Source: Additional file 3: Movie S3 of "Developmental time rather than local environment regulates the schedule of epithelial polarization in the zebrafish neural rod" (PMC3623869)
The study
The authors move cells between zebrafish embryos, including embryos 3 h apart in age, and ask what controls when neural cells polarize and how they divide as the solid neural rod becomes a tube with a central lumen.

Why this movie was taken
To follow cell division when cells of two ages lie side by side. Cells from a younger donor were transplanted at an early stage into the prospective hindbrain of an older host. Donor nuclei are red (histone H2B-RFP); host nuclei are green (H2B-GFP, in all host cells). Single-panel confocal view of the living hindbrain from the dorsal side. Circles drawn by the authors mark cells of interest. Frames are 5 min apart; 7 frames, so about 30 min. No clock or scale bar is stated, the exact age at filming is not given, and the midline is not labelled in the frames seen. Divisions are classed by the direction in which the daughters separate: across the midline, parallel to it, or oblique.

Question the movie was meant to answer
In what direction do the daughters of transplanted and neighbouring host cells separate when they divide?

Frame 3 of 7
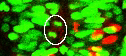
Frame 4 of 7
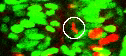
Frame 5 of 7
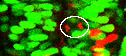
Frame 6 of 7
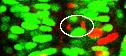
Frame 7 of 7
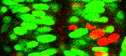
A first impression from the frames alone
Crossing orientation without visible crossing in an older host. Seen: the donor chromatids separate close to perpendicular to the strip, but the inner set halts at its near side and its nucleus is farther outward in frame 7. The notes raise this, and it remains the central puzzle. Inference: spindle orientation and integration on the opposite side may be separate steps, with the first following the donor cell and the second barred by the host's organised apical junctions. A cell body or process could already cross unseen, or crossing could come later.

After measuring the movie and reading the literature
Young cell aims across midline, stays put
In this one movie, one young transplanted brain cell divided as if to send a daughter across the midline, but over the next ten minutes the inner daughter's nucleus stayed on its own side and moved outward like its host neighbours' daughters; the paper's own counts already show that such cells rarely end up across.

In the zebrafish neural rod a progenitor usually divides so that its inner daughter ends up across the midline. Here one younger donor cell divides in an older host. The first reader saw a crossing-type division without a crossing.

What could not be tested comes first: this daughter's final side, its cell body, the host's junctions, and any second such cell. The claim rests on 1 of 1 donor division and ten minutes.

The pixels support the observation. The strip lies at x about 60-61. The donor chromatids separate within about 9 degrees of perpendicular to it. The inner nucleus is 6.5, 8.4 and 12.2 px from the strip in frames 5, 6 and 7. Host neighbours stay still, both nuclear edges move outward, and thresholds hardly matter.

The outward move is not special, however. Both daughters of the circled host division, which divided parallel to the strip, also moved outward by 2-3 px at the comparable step. The donor daughter simply behaves like its host neighbours. Only the combination, crossing axis without crossing, is distinctive.

Isochronic cells differ: in Movie S2 all 6 of 6 medial nuclei first moved contralaterally and ended past the authors' midline arrows, although 2 of 6 later stepped back without recrossing. In Movie S4, 2 of 2 marked pairs ended bilateral.

The source paper largely holds the finding. Figure 3C gives about 51% C-mode among 41 young-cell divisions in old hosts; Figure 3A gives a median of about 8% successful crossings, against about 73% in isochronic transplants. Figure 3B's C-mode drawing keeps both daughters on one side, so the label means orientation. The text does not set these panels together; it reads 3A as the environment failing to promote the crossing division. Crossing was counted at 22-24 hpf in cells not scored for orientation, so linking the two is inference.

The cause is untested. The paper's Background says exchange across the midline is not possible after epithelialization and lumen assembly, and PMC5994761 proposes an impassable gap with stronger same-side adhesions. A review already treats contralateral integration as perhaps separately regulated (PMC2791883). Old cells in young hosts also cross poorly (Figure 3A), which argues against host junctions as the only cause. Adhesion mismatch with clustering and timing remain open, as does an occasional C-oriented division of the kind host cells make.

Verdict: observation confirmed in one cell, mechanism unproven, novelty low. The remaining new point is the unstated inference that orientation follows the donor while integration needs a permissive host. Scoring axis and final side in the same membrane-labelled cells, over hours, would settle it.

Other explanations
(a) Later crossing, or a cell body or process already across: about 20%. For: 10 min and a nuclear label only; sister cells can stay connected across the midline (PMC7774892). Against: 6 of 6 isochronic medial nuclei first moved contralaterally; low final crossing in Fig 3A. (b) Ordinary variation: an occasional C-oriented division of the kind the host itself makes, followed by ordinary outward nuclear movement: about 17%. For: about 17% of 118 host divisions are C-mode (Fig 3C), and both host D-daughters moved outward too. It also ends without crossing, so this movie cannot separate it from the best explanation. (c) Measurement artefact: about 3%; neighbours are stationary and both nuclear edges move outward. Separate question, cause of the non-crossing: junction barrier versus adhesion mismatch, clustering or timing. Old-into-young transplants also cross poorly (median about 17%, Fig 3A), which speaks against a host junction barrier as the only cause.

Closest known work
Nearest: PMC3623869 (source, opened): both rates plotted for this very transplant; left as new is only the explicit statement that orientation and integration come apart, which nobody has scored in the same cell. PMC5994761 (opened at passages): proposes an impassable gap plus stronger same-side adhesions that keep both daughters on the mother's side; same barrier idea, but tied to the switch to parallel divisions, no age-mismatched cells. PMC2791883 (review, opened): treats contralateral intercalation as perhaps separately regulated and describes Ciruna et al. 2006 (not opened), where PCP loss compromises it; the cause differs. PMC7774892 (opened at passages): sisters stay attached across the midline after C-division and adhesions are redeployed; no heterochronic cells.

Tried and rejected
Rejected: drift; threshold dependence; nuclear swelling alone (strip-side edge also moves outward); a visible red process (not established either way). Went against the reading: host D-daughters moved outward too, so outward motion is not a sign of blocked crossing; S2 medial nuclei stepped back later in 2 of 6 divisions (raw x 116 to 110 and 108 to 96), so outward motion can also follow a successful crossing, though these had already crossed; old-into-young transplants also cross poorly. Corrected: by my rod-edge estimate 3 of 6 S2 medial nuclei began on the near side (-15, -6, -2 px; the last within error); the authors' arrows put the final midline about 10 px further left, so starting sides are uncertain, but final sides are not. First attempt to track host daughters failed because nuclei merged; watershed worked for frames 2-4 but not frame 5. Speeds not compared between movies: S2 is transverse, has no scale bar, and its caption (16 frames at 5 min) does not span 15-18 hpf. Searches: checks.

